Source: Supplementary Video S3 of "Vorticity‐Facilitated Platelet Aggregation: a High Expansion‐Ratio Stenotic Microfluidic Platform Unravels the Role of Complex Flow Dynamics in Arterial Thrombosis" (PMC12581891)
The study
The authors perfuse human whole blood from healthy donors through PDMS channels coated with recombinant von Willebrand factor. Each channel (200 µm wide, 70 µm high) narrows to 40 µm at a stenosis with a 30° contraction face and then widens at an expansion angle β of 30° to 150°, to test how rotational flow (vorticity) relates to platelet aggregation.

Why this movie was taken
It is part of the tests varying the input shear rate (γ0). After a title card, three panels show the β = 150° channel at γ0 = 1,000 (left), 2,000 (middle) and 5,000 s-1 (right). Imaging is differential interference contrast, with no fluorescent marker. Flow direction is not stated; the shape suggests right to left, with the expansion zone left of the narrowing. Perfusion lasts 300 s; the printed clock (min:s) ends at 04:57. The scale bar is not labelled; similar figure images use 50 µm.

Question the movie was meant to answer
Does input shear rate affect platelet aggregation in this channel shape, and if so where and how does it develop over time?

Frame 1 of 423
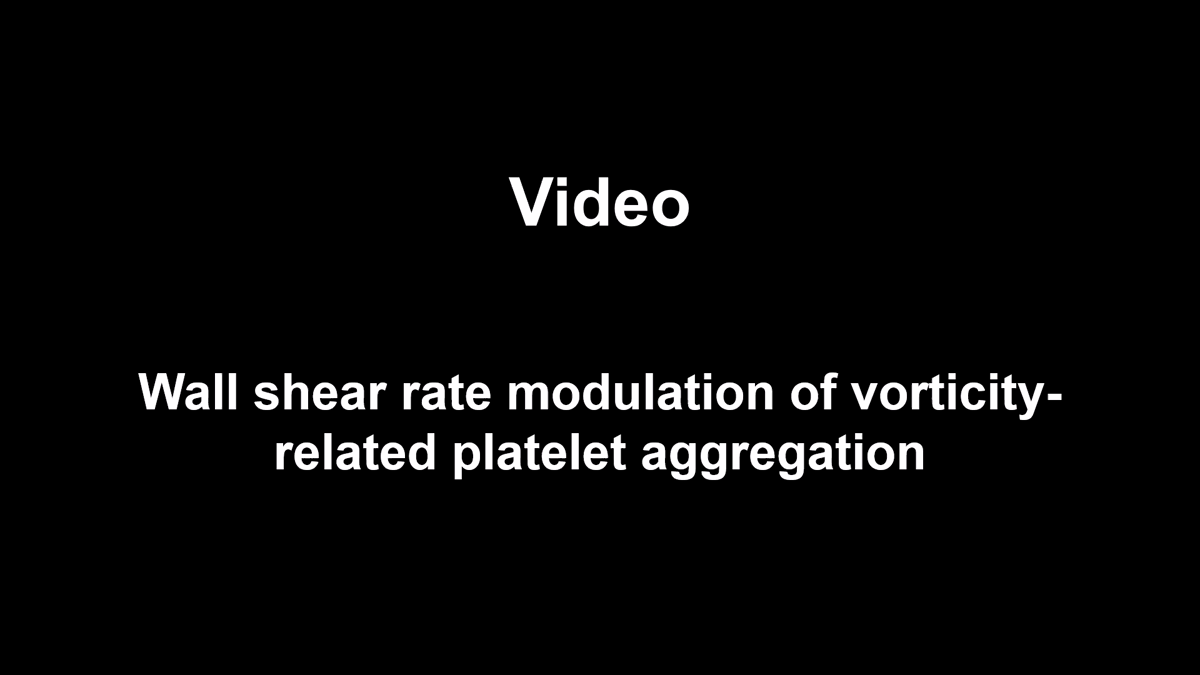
Human platelets in flowing whole blood are about to meet a wall coated with von Willebrand factor (VWF), the protein that lets them stick where flow is fast. From other work, red cells crowd toward the channel centre and push platelets to the wall. There, high shear and stretching flow unfold VWF and expose its A1 domain, which platelet GPIbα grips through fast, short-lived bonds. Slowed platelets can then activate integrin αIIbβ3, which binds VWF and fibrinogen and links platelets to one another, while released ADP and thromboxane may recruit more.

The stenosis squeezes blood to a fifth of the channel width, so cells speed up sharply, then slow abruptly where the channel opens at 150°. Behind such a steep expansion the stream may separate and rotate, perhaps holding platelets near the wall for longer. Raising input shear from 1,000 to 2,000 and 5,000 s-1 tests whether stronger flow promotes this capture or tears weak bonds apart.

This frame is only a title card, so no blood, wall or platelet is visible and the starting state cannot be judged. Its phrase "vorticity-related" is the authors' interpretation. Without a fluorescent marker, aggregates will have to be recognised by their texture and persistence against moving blood.

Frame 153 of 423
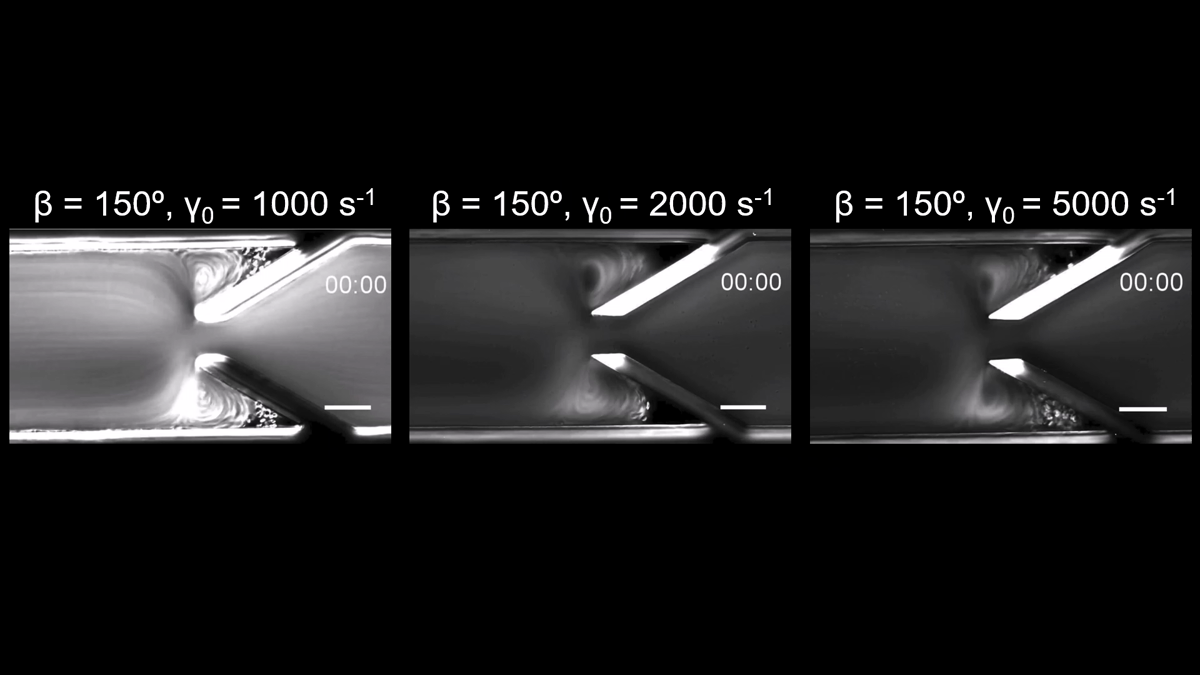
At the start of the clock (00:00), blood is already moving through all three channels, and cells are caught in recirculating eddies in the sheltered pockets behind the stenosis. Their paths blur into nested loops on both sides of the jet, even at 1,000 s-1. This supports the presumed flow direction and confirms the separation suggested earlier, although a single frame cannot give rotation speed.

Deeper in the pockets, cells are resolved as separate grains and rings, most clearly at 1,000 and 5,000 s-1. They are therefore slow or stationary, and are probably mostly red cells washed in or settled there, since red cells far outnumber platelets. They should not be counted as aggregate.

No distinct platelet mass is visible at the stenosis tips or along the pocket walls. Single platelets may already be tethering through GPIbα to VWF, but would be hard to see here. The panels differ in brightness, so growth should be judged within each channel from this baseline.

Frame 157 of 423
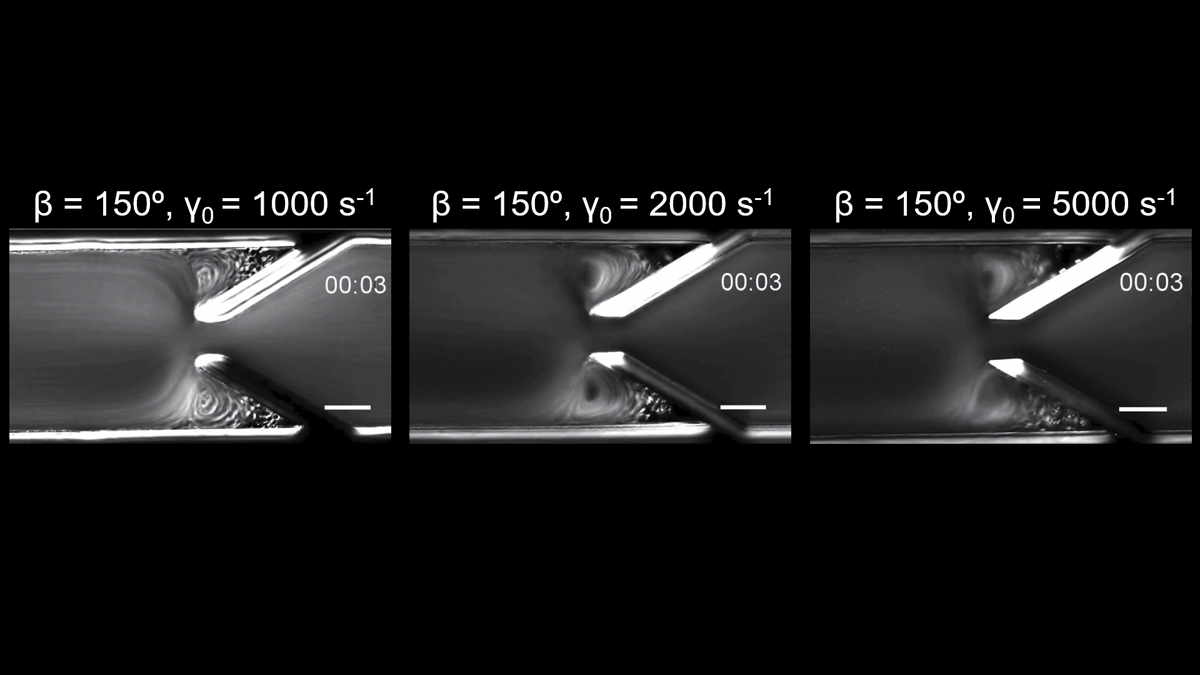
In these first three seconds, the eddies keep circulating blood cells behind the stenosis at all three shear rates, and cells are moving into the quiet corners beyond them. This is clearest at 2,000 s-1, where the lower corner was almost empty at 00:00 and now holds a loose group of separate cells reaching further toward the wall junction. The eddy's outer edge probably hands cells to this slow fluid, where they leave only gradually. At 5,000 s-1 the grains in the lower pocket rearrange from frame to frame, so many of those cells are drifting rather than firmly attached.

A few small bumps do persist on the downstream face of the upper constriction at 5,000 s-1. They could be adhering platelets, but red cells or surface debris would look the same at this size.

No growing aggregate is visible yet. The dimming at 1,000 s-1 spans the whole stream, so it does not report platelet capture.

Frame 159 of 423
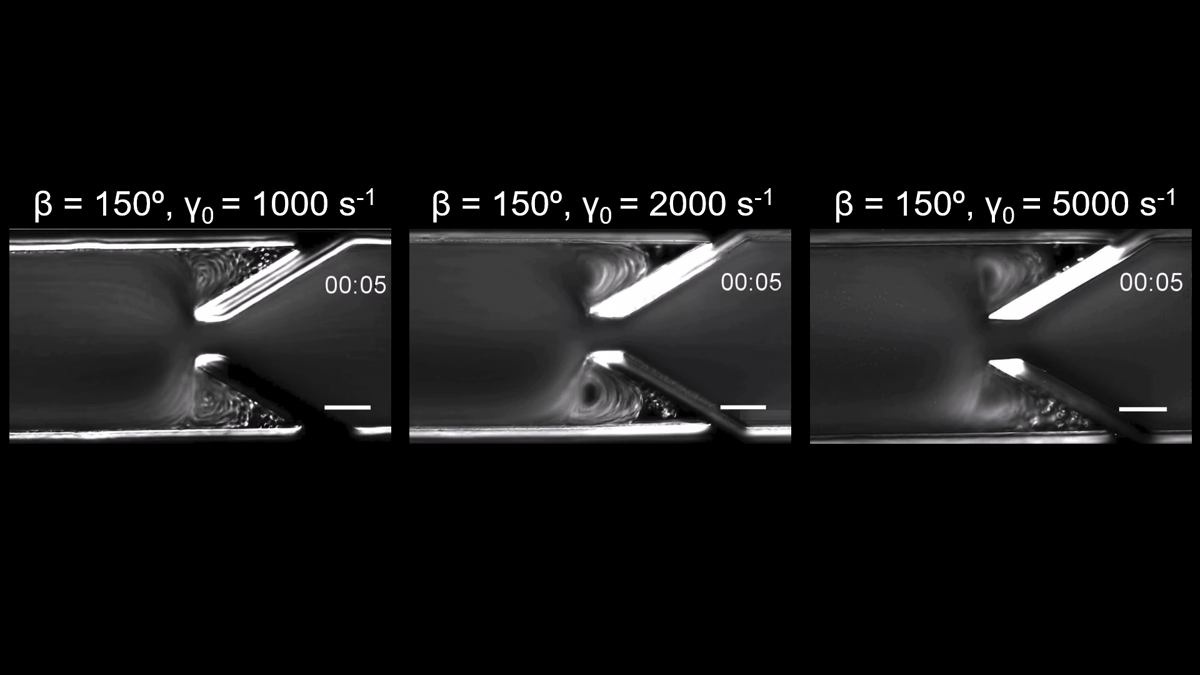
Over these two seconds the blood keeps recirculating behind each stenosis, and the only hint of capture is one or two small grains on the downstream corner of the lower tip at 2,000 s⁻¹. They stay there from 00:03 to 00:05 while the eddy streams past, so they could be the first platelets held on VWF. A focus shift just before may have revealed rather than added them, and debris would look the same.

Cells in the quiet corners are still being exchanged rather than building up. At 2,000 s⁻¹ the loose group in the lower corner changes arrangement without clearly growing, so the earlier influx looks more like fluctuating traffic at the eddy's edge than steady filling. At 5,000 s⁻¹ the lower pocket's grains also keep shifting, which argues against their being bound to one another, whereas the small bumps on the downstream face of the upper constriction hold their places and are probably attached.

A quiet start is plausible: from other work, platelets must first tether and activate integrin αIIbβ3 before stable aggregates grow. The stream-wide dimming at 1,000 s⁻¹ is not evidence of capture.

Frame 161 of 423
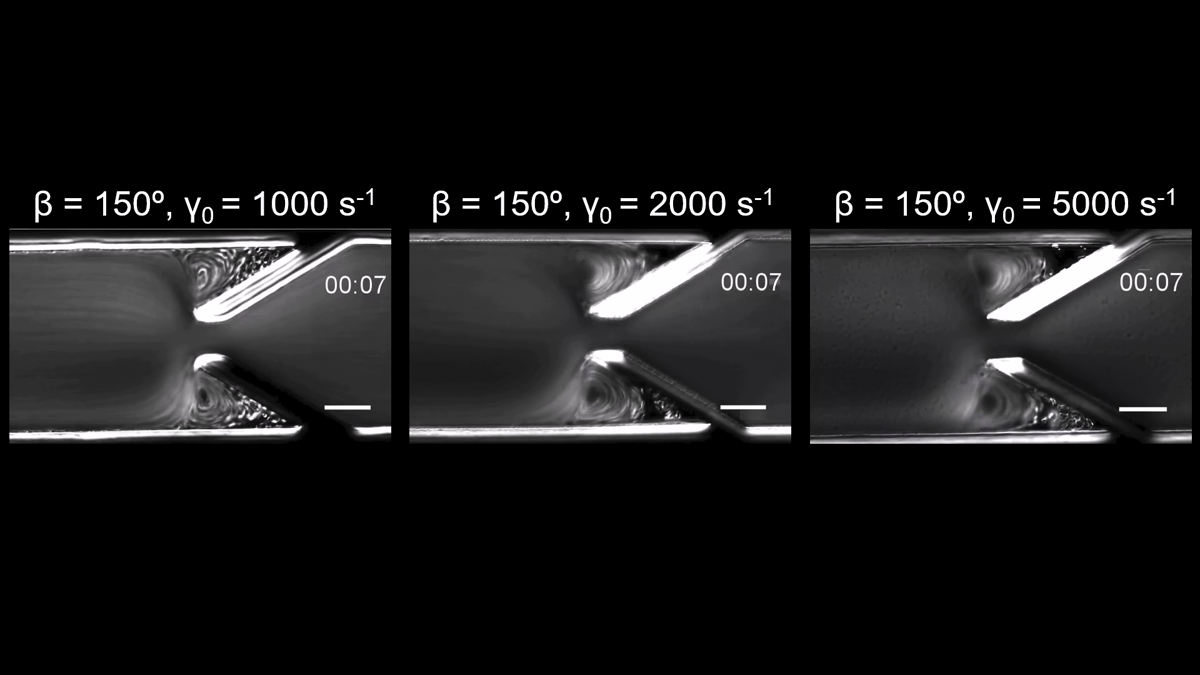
Platelets have probably begun to stick at the lower stenosis tip at 5,000 s⁻¹. A small group of grains appears just off its downstream corner at about 00:06 and is sharp and attached at the corner by 00:07, where blood leaves peak shear and meets the eddy. At 2,000 s⁻¹ the few grains on the lower tip also stay in place, with a thin thread trailing along the edge of the jet. Both groups are only a few cells across. VWF stretched at the tips could capture them through GPIbα, but no marker identifies them.

At 1,000 s⁻¹ the pockets look more crowded, with more separate cells between the eddy and the corner, especially on the upper side. The eddy is probably feeding cells into this slow fluid, and they arrive as loose grains, as expected for passive trapping, mainly of red cells.

At 5,000 s⁻¹ scattered specks also become clearer over the channel surface downstream of the stenosis. They could be single platelets tethering to the floor or ceiling, but the eddies sharpen at the same time, so a focus shift may simply have revealed them.

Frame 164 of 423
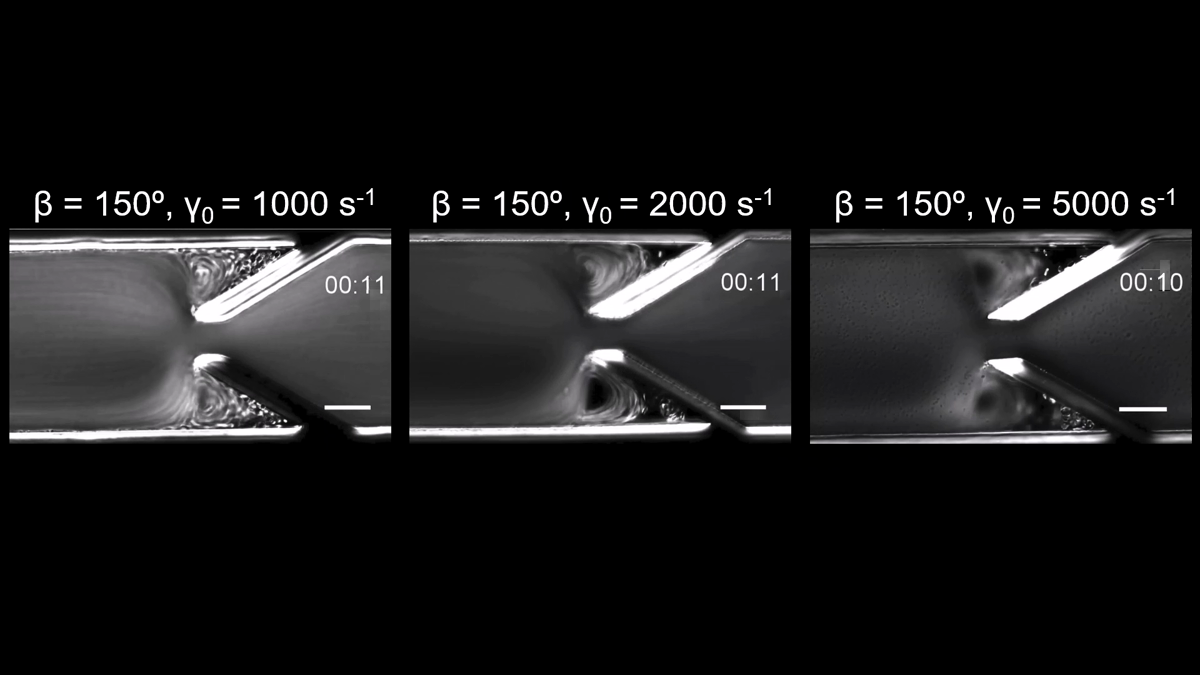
Small deposits, probably platelets, now mark the stenosis tips at all three shear rates. At 1,000 s⁻¹ a bump appears on the downstream edge of the upper tip from about 00:08 and persists to 00:11, and grains gather at the downstream corner of the lower tip by 00:10. At 5,000 s⁻¹ the group of grains on the lower tip stays put from 00:07 to 00:11. At 2,000 s⁻¹ only a few grains cling to the lower tip. Cells leave the narrowing here and shear falls sharply, so VWF stretched at the tip could capture platelets by GPIbα, and the slower fluid just behind could spare their bonds. That is a guess: trapped red cells or debris could look similar at this size.

At 5,000 s⁻¹, specks stand out more widely over the expanded channel, sharp against fast blood, so they are probably attached to its floor or ceiling. Single platelets on VWF would fit, but the eddies blur as the specks sharpen, so a focus shift toward that surface may explain their apparent increase. The tip cluster is visible at both focus levels.

The eddy cores lighten and darken briefly at the two lower shear rates, which suggests varying cell content rather than aggregation.

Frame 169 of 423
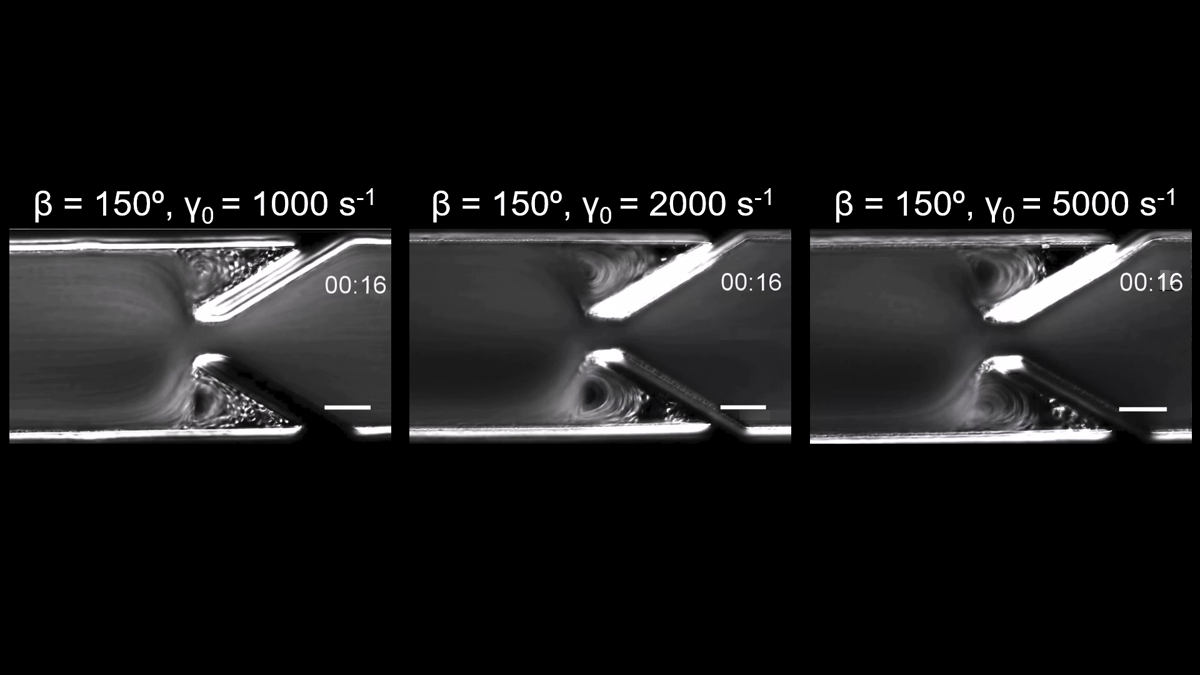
The platelet cluster on the lower tip at 5,000 s⁻¹ is probably growing. It becomes larger and coarser from 00:10 to 00:16, staying in place beside the fast jet. A similar deposit becomes visible on the upper tip at 00:15 and persists. Here blood leaves peak shear and meets the eddy, so platelets could catch stretched VWF through GPIbα and then hold one another through αIIbβ3; those molecular steps are inferred.

The specks across the expanded channel fade at 00:15–00:16 as the eddies sharpen, which supports a focus shift rather than mass detachment. That shift may exaggerate the upper deposit's sudden appearance, but the lower cluster persists through it.

At 2,000 s⁻¹ the lower tip's grains also thicken, with a small lump hanging from its downstream corner from about 00:14 to 00:16 while the eddy turns beside it. At 1,000 s⁻¹ the tip grains persist, and separate grains crowding the pockets reach closer to the tips, still fitting passive trapping.

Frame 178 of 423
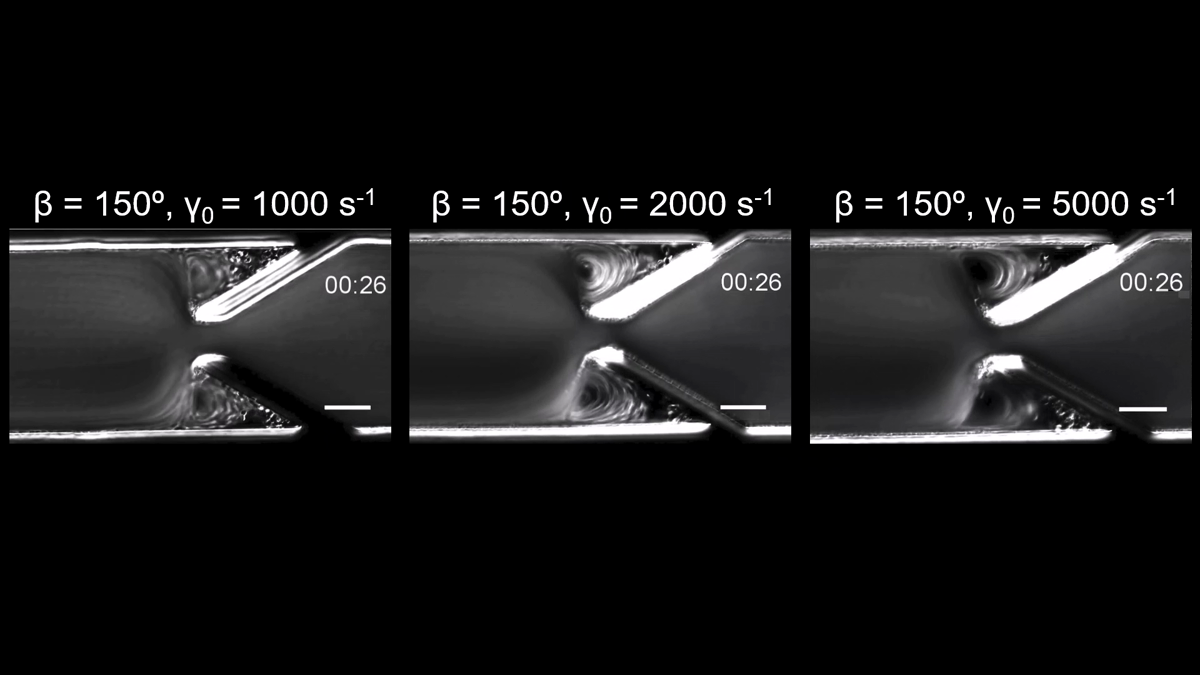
Platelets are probably accumulating slowly at both stenosis tips at 1,000 s⁻¹. The small bump on the upper tip persists and becomes a rough, grainy fringe by 00:21–00:26, and grains also cling to the downstream underside of the lower tip while the eddy turns beside them. Growth is only a few cells' worth, and focus changes could account for part of it. Both deposits sit where blood leaves the narrowing, which fits capture on stretched VWF through GPIbα followed by platelet–platelet bonding; that mechanism is inferred.

At 2,000 s⁻¹ the lower tip gains material in two places. Its downstream corner turns grainy and trails a short strand along the jet edge, and a bump rises on its throat-facing side from about 00:19 and enlarges to 00:26, so some platelets probably stick where shear is highest. At 5,000 s⁻¹ the lower cluster stays attached and becomes modestly broader, so its bonds are withstanding the strongest flow here.

The eddy cores repeatedly empty and refill at all three shear rates, and deeper cells, some visibly ring-like and probably red cells, keep rearranging. The pockets are therefore still exchanging cells rather than clotting.

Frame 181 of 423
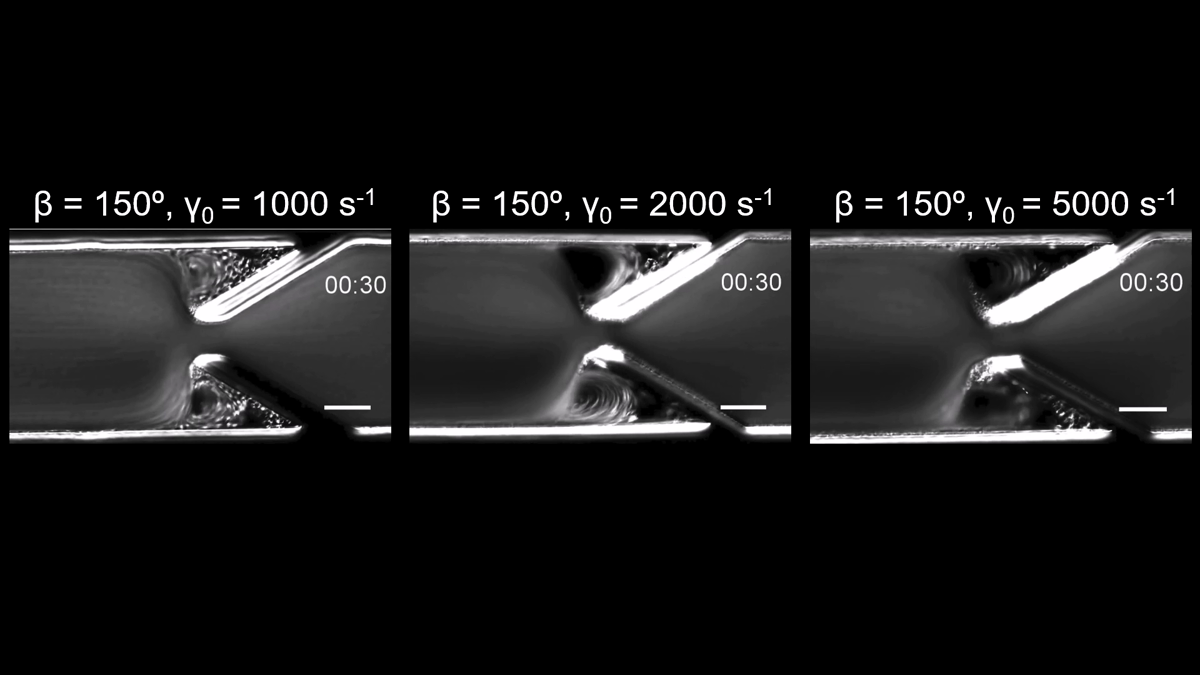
The deposits, probably platelets, are growing at both higher shear rates. At 2,000 s⁻¹ the lower tip's roughness resolves into a grainy clump at the downstream corner that stays put from 00:27 to 00:30 as the eddy sweeps past, and the bump on its throat-facing side persists. The clump's outline changes each second, so platelets may be joining, leaving or shifting within it. A smaller fringe of grains also persists on the upper tip. At 5,000 s⁻¹ the lower cluster looks broader and coarser by 00:28–00:30, and the upper deposit extends as a loose string of grains along the edge between jet and eddy at 00:29–00:30. That string fits platelets captured at the tip and drawn downstream, though focus could contribute. At 1,000 s⁻¹ the tip deposits barely change.

The upper eddy at 2,000 s⁻¹ loses cells from its core, which widens steadily into a nearly empty zone by 00:30, while the lower eddy stays populated. The two pockets therefore exchange cells independently, and neither core is clotting. Ring-like cells, probably red cells, keep regrouping deeper in the upper pocket, so their clumps are loose.

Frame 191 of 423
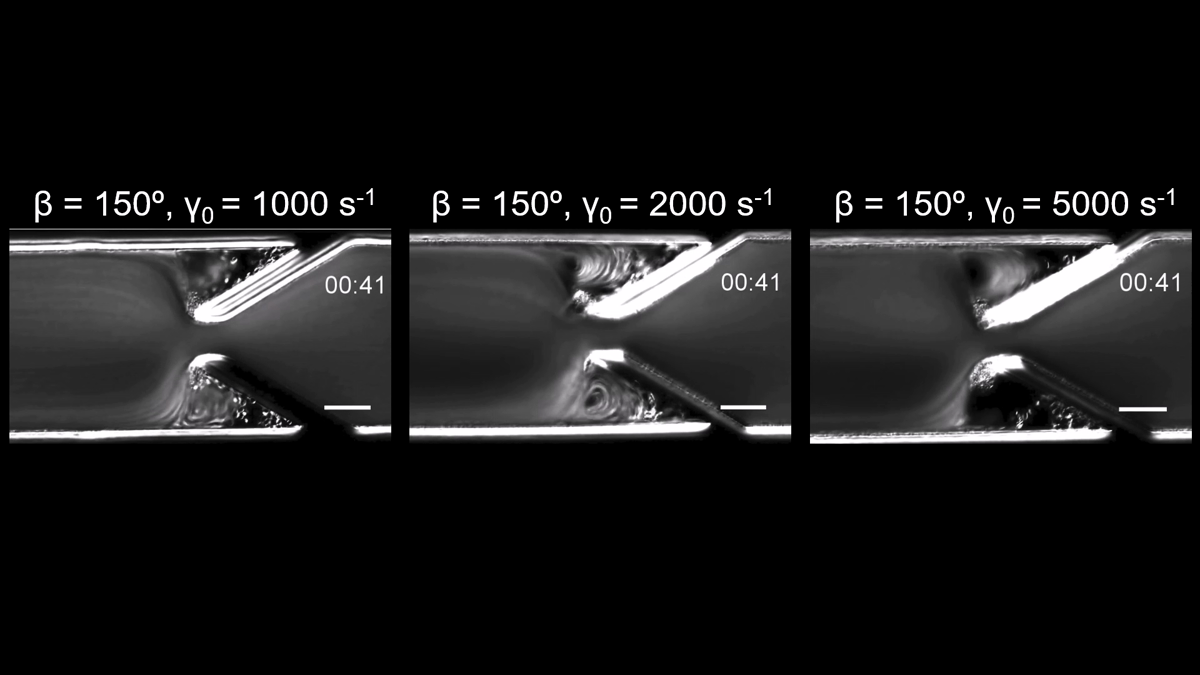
Platelet aggregates at 2,000 s⁻¹ now appear to be gained and lost, rather than simply growing. The lower-tip clump stretches along the eddy's edge by 00:32, persists to 00:35 and bulges into the throat as a rounded ball at 00:36, but the corner is nearly bare about a second later. The bump on its throat-facing side disappears with it, so most of the deposit probably tore off together. Drag rises as a clump projects into the jet, and GPIbα–VWF or young αIIbβ3 bonds may then fail. A small grainy tag returns by 00:41.

At the upper tip, a clump several times larger than the earlier fringe appears between 00:39 and 00:41. That is abrupt for one-by-one recruitment, and a bump on the throat-facing edge at 00:39 suggests a preformed aggregate may have slid along the wall and lodged there.

At 5,000 s⁻¹ the upper string is gone by 00:36, leaving a compact cap, while the lower cluster holds beside an eddy largely empty of cells, so it does not depend on a crowded eddy core to remain attached. At 1,000 s⁻¹ both tip deposits become thicker and more tightly grained, so slow recruitment continues there too.

